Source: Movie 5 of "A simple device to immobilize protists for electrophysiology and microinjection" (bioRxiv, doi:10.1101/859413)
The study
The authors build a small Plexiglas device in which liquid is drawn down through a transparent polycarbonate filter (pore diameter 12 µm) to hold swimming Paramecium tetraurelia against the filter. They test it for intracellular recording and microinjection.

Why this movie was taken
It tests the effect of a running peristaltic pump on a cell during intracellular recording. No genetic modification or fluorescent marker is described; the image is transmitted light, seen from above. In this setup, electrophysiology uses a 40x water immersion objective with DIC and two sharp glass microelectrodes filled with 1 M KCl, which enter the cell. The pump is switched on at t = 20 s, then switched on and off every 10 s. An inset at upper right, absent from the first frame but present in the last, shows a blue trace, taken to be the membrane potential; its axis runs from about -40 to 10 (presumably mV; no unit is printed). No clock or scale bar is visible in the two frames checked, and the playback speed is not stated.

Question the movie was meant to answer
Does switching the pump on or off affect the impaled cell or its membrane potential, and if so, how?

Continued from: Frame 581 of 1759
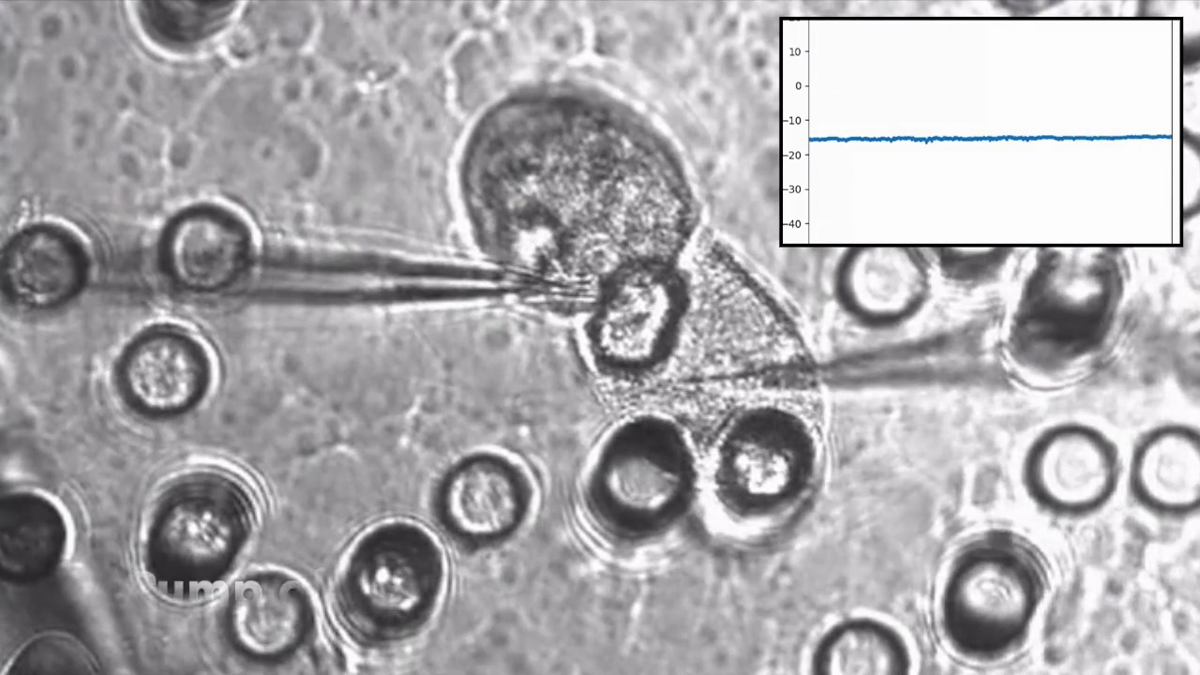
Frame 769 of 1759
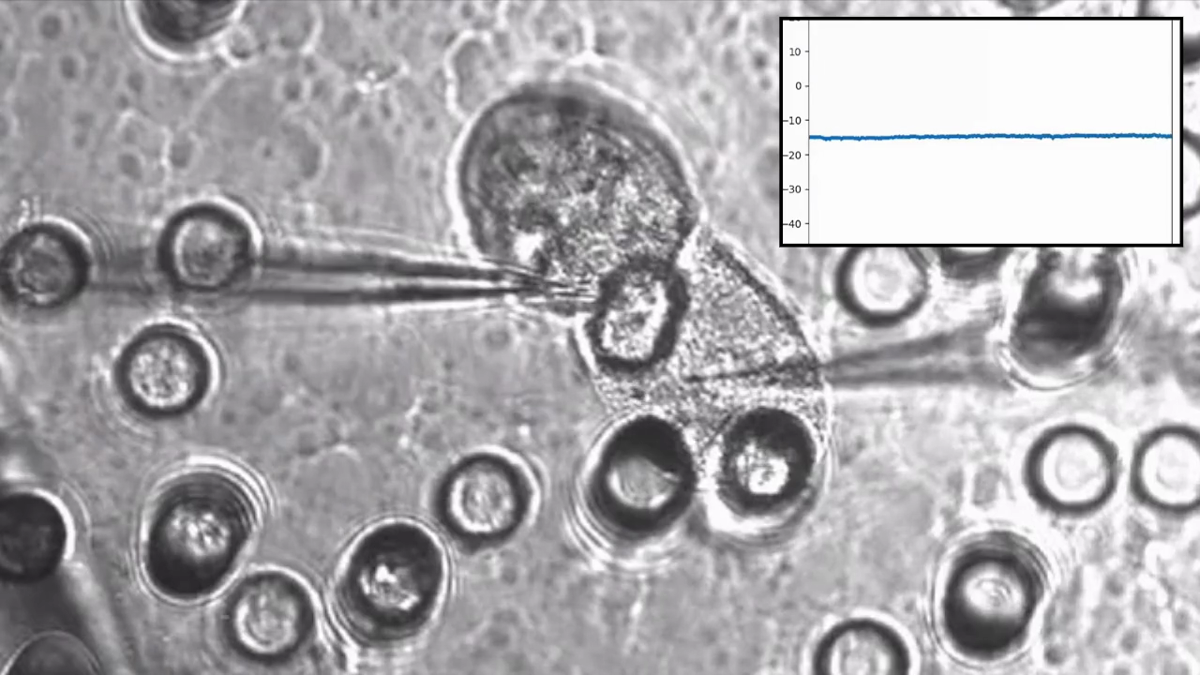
With the pump off, the impaled cell completes another probable contractile vacuole cycle, expelling water that enters by osmosis. The bright body near the left electrode vanishes abruptly soon after the last frame, about 12 s after its previous loss, and stays absent for roughly 3 s. It then reappears at the same site as a small spot and enlarges. Quick loss followed by gradual regrowth in place fits emptying and refilling better than streaming or focus drift, although the pore opening is not resolved. This emptying comes more than 2 s after suction ended, and the first one came before any pumping in the movie, so the pump need not drive it.

The membrane potential levels off near −14.5 mV, with no step or Ca²⁺ action potential. Apparent expulsion therefore neither disturbs the recording measurably nor breaks a seal. The outline and both electrode entries hold nearly steady, without the rhythmic movement seen during pumping, so settling after pump-off is largely finished, while granules in the upper lobe keep streaming.

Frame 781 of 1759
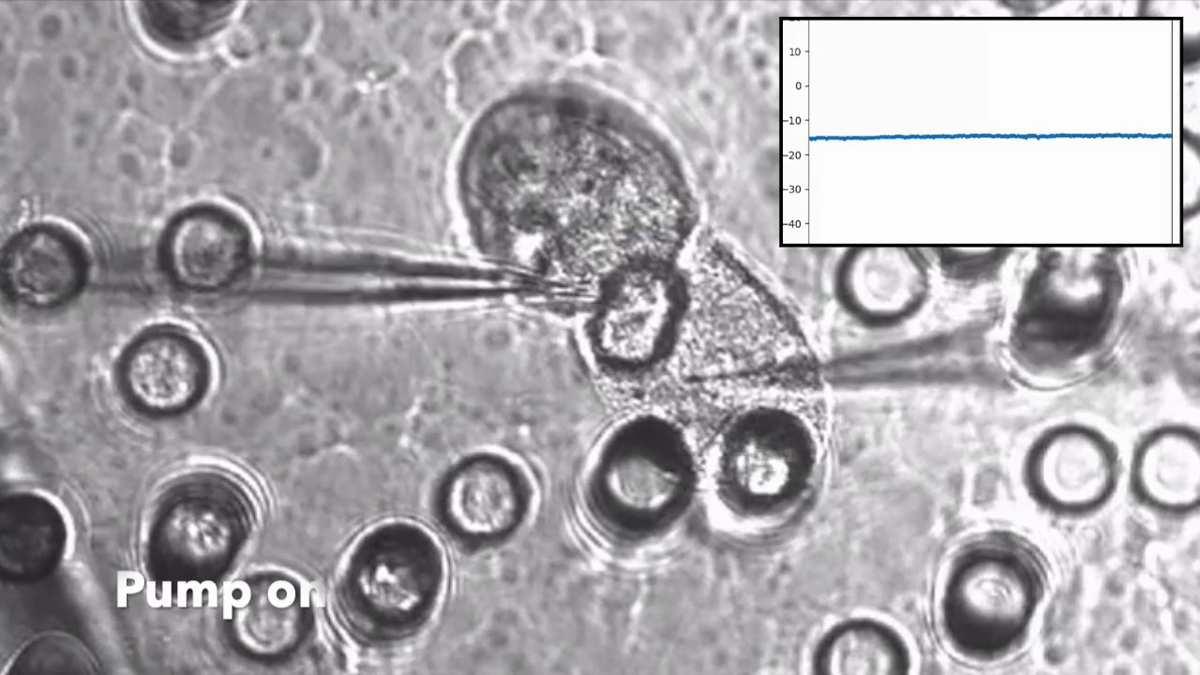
The impaled cell shows no visible response as the second "Pump on" label appears. If labels are 10 s apart, this interval lasts only about half a second. Its membrane potential stays near −14.5 mV, with no Ca²⁺ action potential, hyperpolarizing receptor potential or added noise, so there is still no sign of a large mechanosensitive current or a failing electrode seal.

The upper lobe has not yet bulged, the lower lobe has not drawn in at the right electrode, and both electrode entries hold still. At the first switch-on, that shape change followed the label closely, but label and flow need not be exactly synchronized. A bulge in the coming frames would strengthen the case for suction pressing the cell against the filter; its continued absence would weaken it.

The bright body near the left electrode, probably the contractile vacuole, remains visible without emptying, while nearby granules shift only slightly.

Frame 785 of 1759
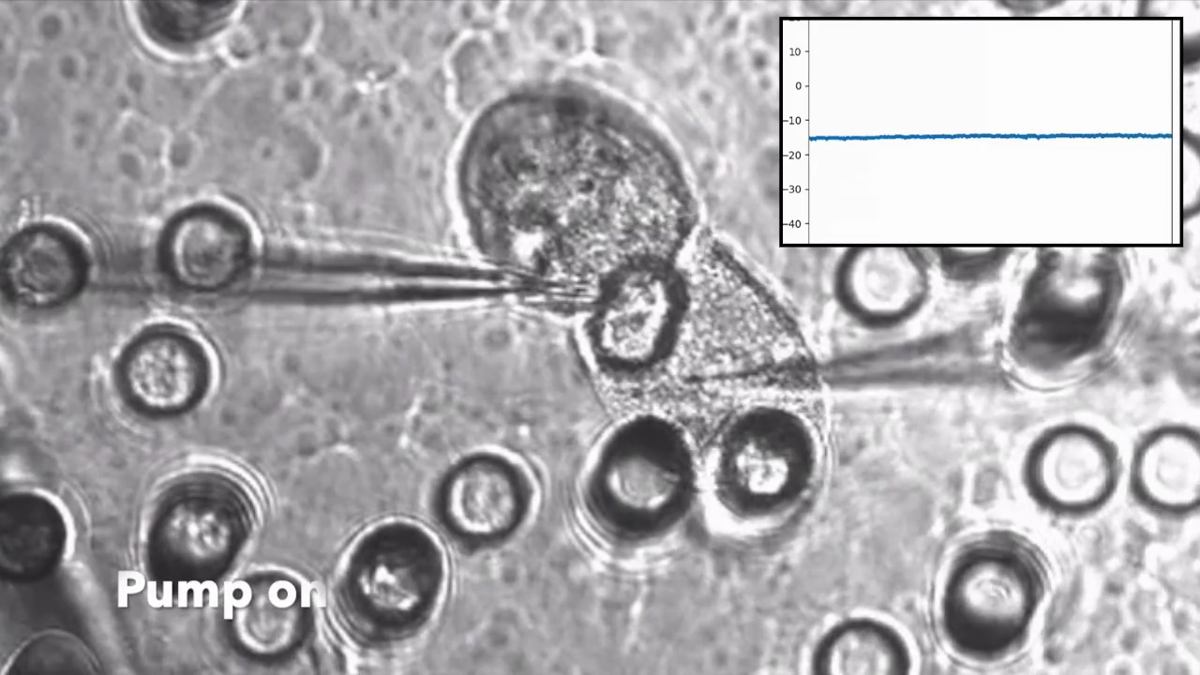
The impaled cell probably begins to feel the second pump-on, but only as a faint mechanical change. Over these four frames, roughly 0.2 s if the labels are 10 s apart, the lower lobe's edge seems to draw in slightly near the right electrode and the bright margin beside the nearest pore thickens. The shift comes late in the interval and is in the same direction as at the first switch-on, so it fits returning suction pulling the flexible cell surface toward the filter. It is close to the limit of what can be resolved, and a slight focus change could mimic it. The upper lobe has not clearly bulged, so the repeat is incomplete.

The membrane potential stays near −14.5 mV, with no Ca²⁺ action potential or hyperpolarization. So soon after switch-on, this rules out only a large, immediate response. Both electrode entries hold, and the probable contractile vacuole remains filled.

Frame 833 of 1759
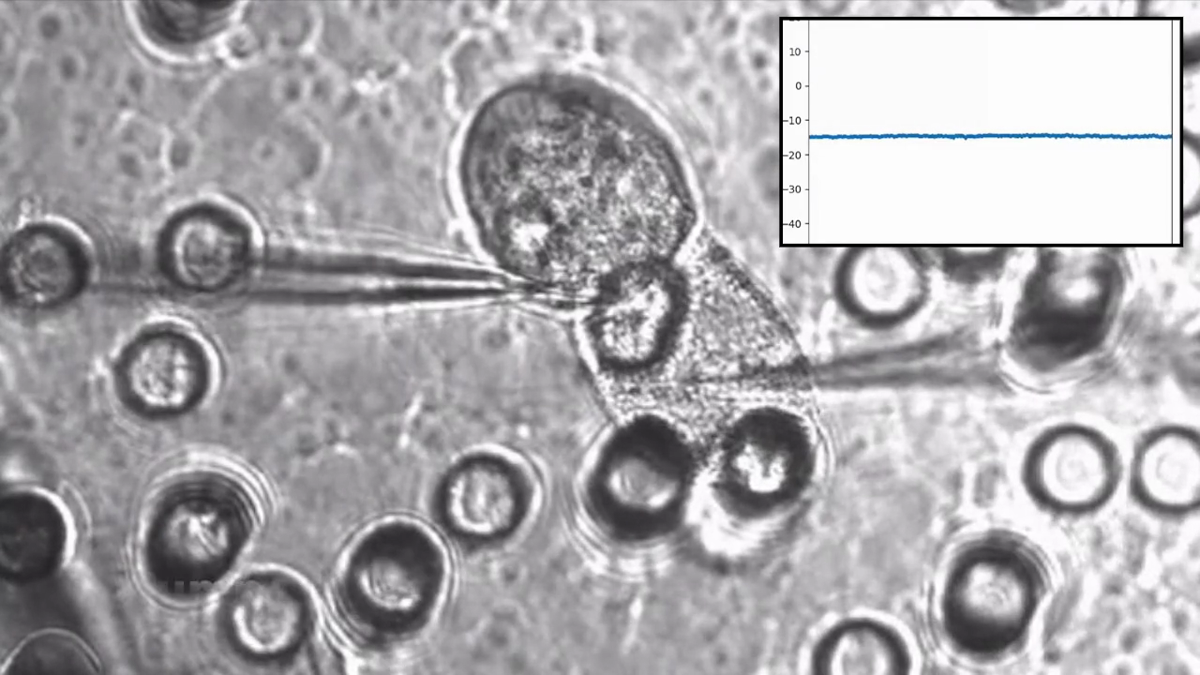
The impaled cell now repeats its deformation from the first pump-on, confirming the faint start in my last note. The lower lobe draws in at the right electrode, the bright margin beside the nearest pore widens, and the upper lobe bulges at its far end, supplying the part of the repeat that was missing. Suction pulling a soft cell against the filter is now clearly likelier than spontaneous movement. The change comes in two steps, one just after the last frame and a larger one about a second later, after which the lobes begin to ease back. That course fits a pulsating flow building up better than smooth viscoelastic yielding. The waist barely moves, so the cell is deformed more than shifted.

The membrane potential stays within about 1 mV of −14.5 mV, with no Ca²⁺ action potential or hyperpolarization. Assuming 10 s between labels, about 2 s of pumping has passed, so the cell bends without a detectable receptor potential. Opposing currents from anterior and posterior channels could partly cancel. The right electrode's tip blurs as the lobe shifts, but the steady voltage argues against a failing seal. The probable contractile vacuole stays filled.

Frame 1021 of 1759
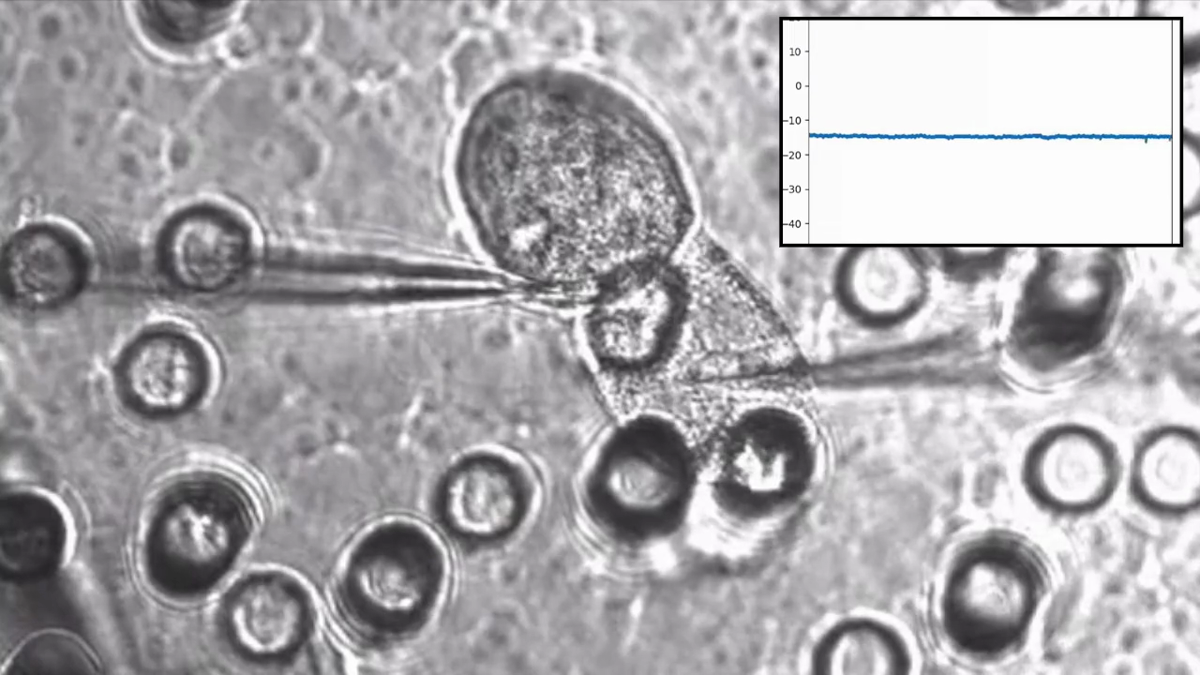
The impaled cell carries its probable contractile vacuole through another cycle while pump pulses deform it. The bright body near the left electrode stays filled for roughly the first 3 s, vanishes abruptly, stays absent for a few seconds, then regrows at the same site. The previous loss was about 12 s earlier, with the pump off, and the earlier intervals were about 11 and 12 s. The cell therefore probably continues expelling osmotic water on its own rhythm, largely independent of suction.

The pump's beat is plain again: about five times, every 1.5 s, the upper lobe pushes out and eases back while the lower lobe draws in and relaxes. Around that rhythm the upper lobe remains bulged.

The membrane potential stays near −14.5 to −15 mV, with no Ca²⁺ action potential, lasting shift or dip at each pulse. A brief downward blip of about 1–2 mV appears only near the end, well after the vacuole empties, so emptying is an unlikely cause. It could be a small K⁺ current or electrical or mechanical pickup, although the other pulses produce nothing similar. The right electrode's tip becomes clearer late, suggesting a small shift in the lower lobe or in focus, without seal failure.

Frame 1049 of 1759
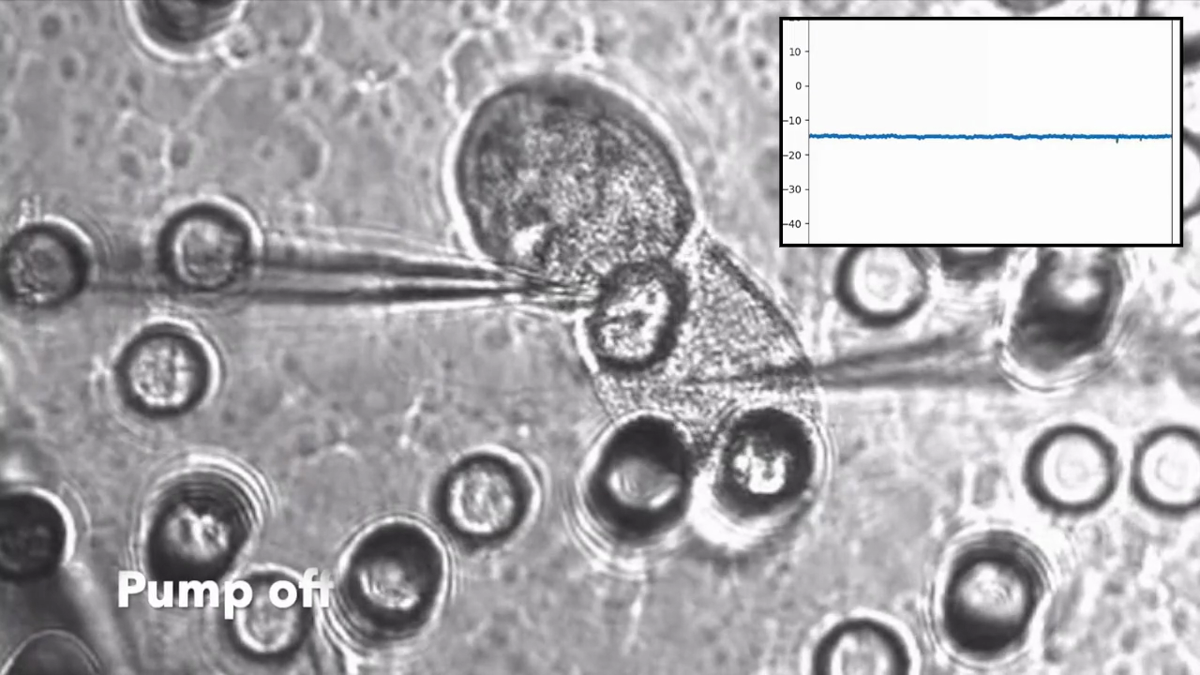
The impaled cell relaxes mechanically again as the second "Pump off" label appears, still with no large electrical response. The upper lobe draws in at its far end and its granules look coarser, while the lower lobe spreads slightly at the right electrode and the bright margin below it thins. The last pump pulse is still visible before the label, and the return begins within about a tenth of a second after it. It repeats the first switch-off. With two matching on/off cycles, a suction-driven, reversible deformation is well supported, though slight vertical movement through focus may exaggerate it.

The membrane potential remains within about half a millivolt of its level during pumping, without a Ca²⁺ action potential or hyperpolarization, so unloading the cell opens no large mechanosensitive current and both seals hold. Too little trace follows the label to judge a smaller shift. The downward blip simply moves into the past; because it preceded the label and the visible relaxation, mechanical unloading is an unlikely cause.

The probable contractile vacuole remains filled and looks slightly larger and rounder, consistent with continued filling after its recent regrowth.

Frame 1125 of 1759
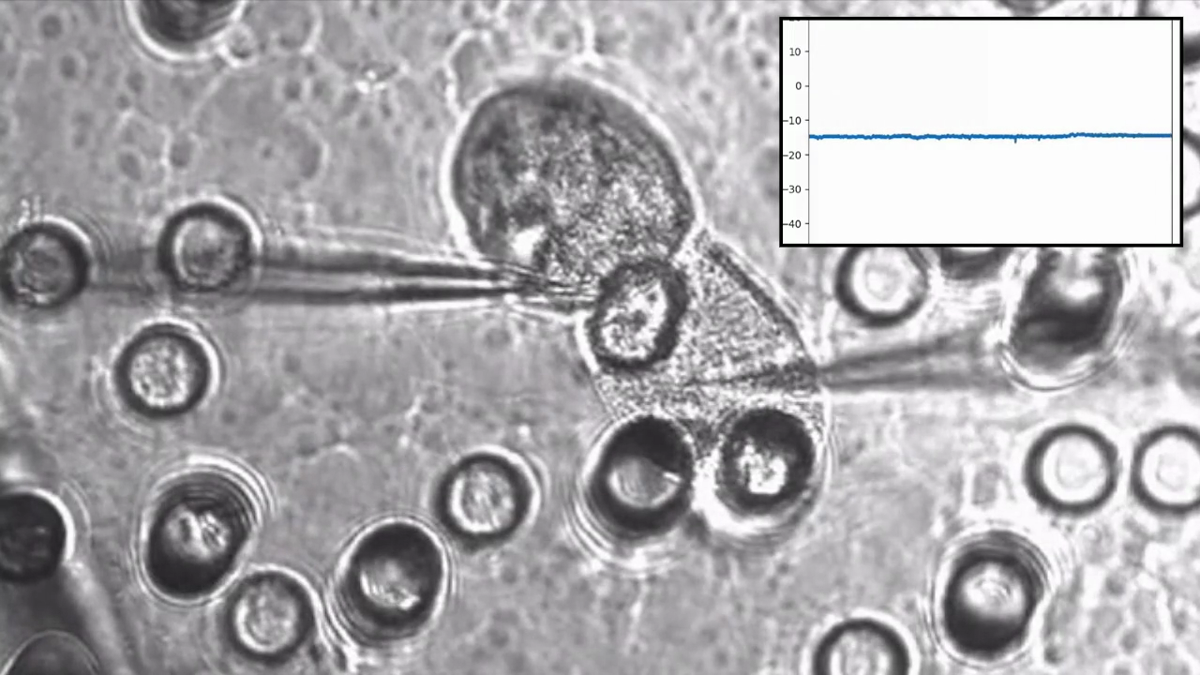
The impaled cell finishes settling after switch-off, and the trace now shows a small electrical shift close to that moment. Membrane potential rises by about half a millivolt, to near −14 mV, then eases back slightly. Counting back along the trace, the rise begins around the label and visible relaxation. The following record also looks smoother than the ragged stretch during pumping, and the rhythmic movement has stopped, favouring pump vibration or pickup as part of that noise.

Relief of suction may have closed a few K⁺ channels or slightly altered electrode leak; a flow-dependent electrode offset is equally plausible. The first switch-off had a rise of only about 0.3 mV, and drift of this size also occurs away from any switch, so chance is not excluded. Either way, the shift is far too small to trigger a Ca²⁺ action potential.

The lower lobe keeps spreading at the right electrode, whose shaft inside it becomes clearer, while the left electrode's entry holds. The probable contractile vacuole stays filled, as expected if its roughly 12 s rhythm continues, and upper-lobe granules keep streaming.

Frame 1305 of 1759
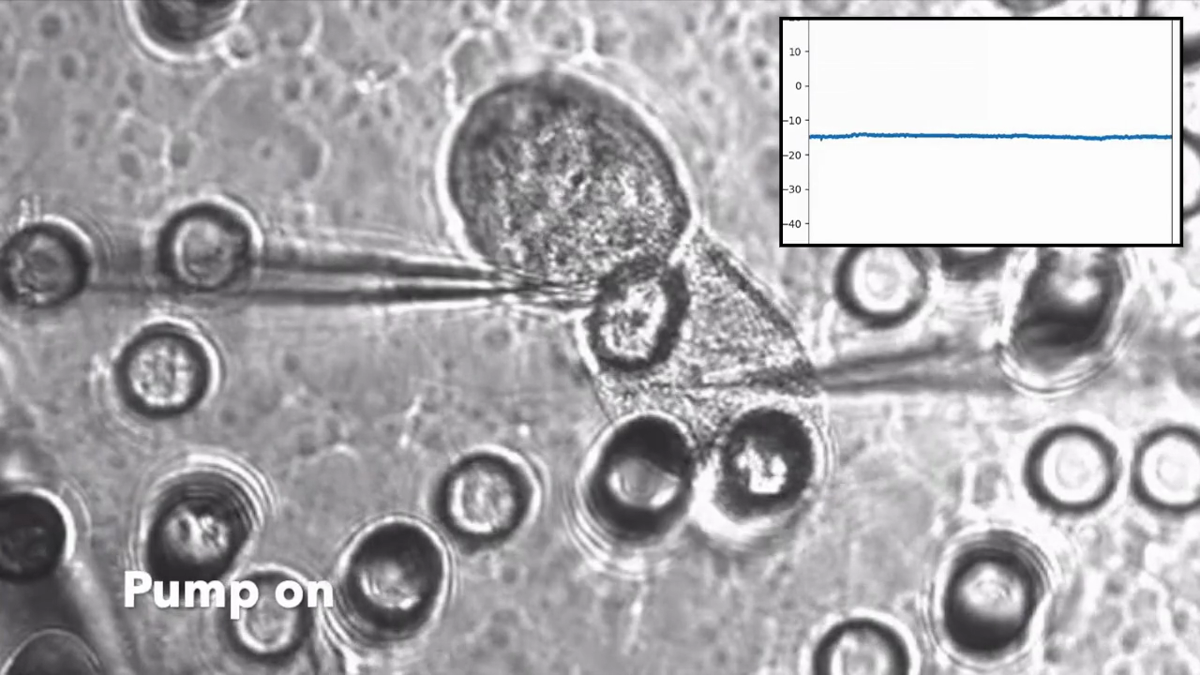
The impaled cell empties its probable contractile vacuole once more with the pump off, and only then starts to yield to suction a third time. The vacuole stays full for about 4 s, then disappears before the "Pump on" label and has not visibly refilled. Its loss comes roughly 13 s after the previous one, supporting an intrinsic osmoregulatory rhythm that pump switching does not reset.

After the label, the cell stays still for more than a second. Only in the last frames does the upper lobe begin to bulge at its far end and the lower lobe's edge begin to draw in at the right electrode, in the same directions as before. While the pump was off, the upper lobe also crept slowly sideways, toward its left flank, by well under a micrometre. This creep needs no suction, so it is probably the cell pivoting on its electrodes or slowly changing shape.

Membrane potential sinks gradually from about −14 to −15 mV while the pump is still off, dips slightly, then recovers by about 0.5 mV. The dip falls near vacuole emptying and before the label, but earlier emptyings had no clear electrical partner, so coincidence is likely. The rise after switch-off faded without suction, which favours slow drift over a flow-dependent shift. The trace is too early to show any effect of this switch-on. No Ca²⁺ action potential appears.

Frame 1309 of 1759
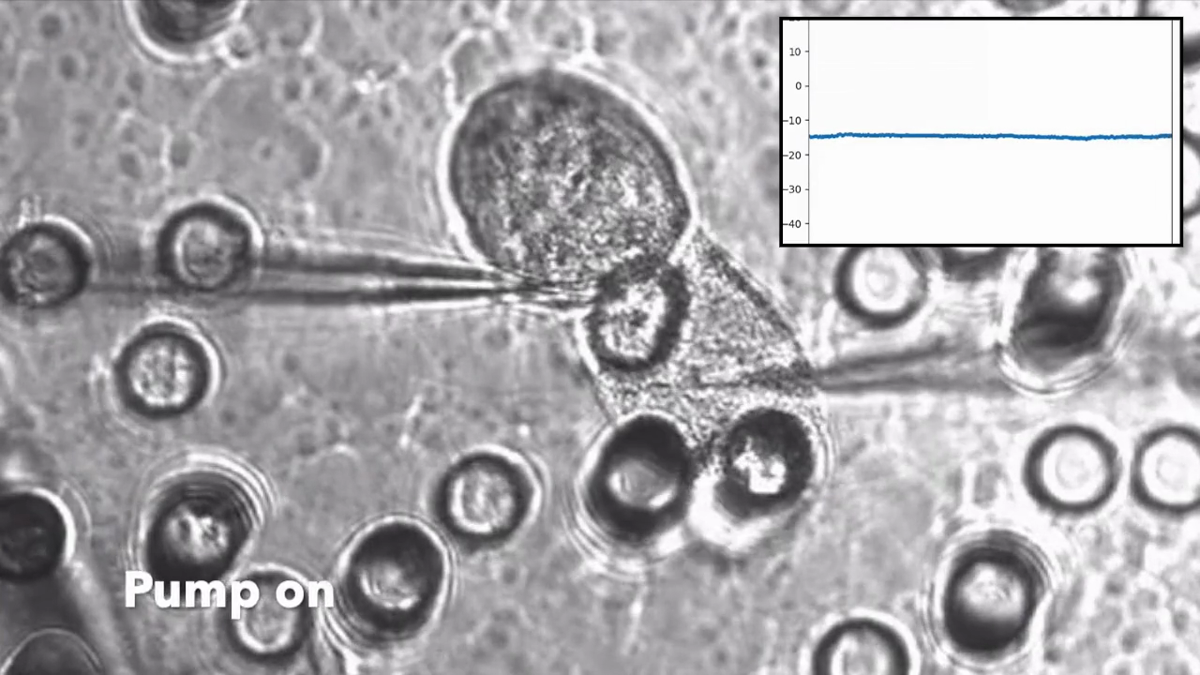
The impaled cell continues to yield to its third pump-on, over what is probably only about 0.2 s if the labels are 10 s apart. The lower lobe draws in a little more: the bright margin between the two pores beneath it widens, and a smooth part of the right pore's rim becomes clearer, as if the thin granular cell edge had pulled off it. The upper lobe extends very slightly at its far end, while its left flank narrows a touch. This is probably the fast early phase of suction-driven yielding seen at the second switch-on, though a slight focus change could exaggerate it.

Membrane potential stays near −14.5 mV, without a Ca²⁺ action potential or hyperpolarization, so this quick deformation evokes no large, immediate receptor potential. A small or delayed one cannot yet be excluded. Both electrode entries hold, and the probable contractile vacuole has not visibly refilled, as expected so soon after emptying.

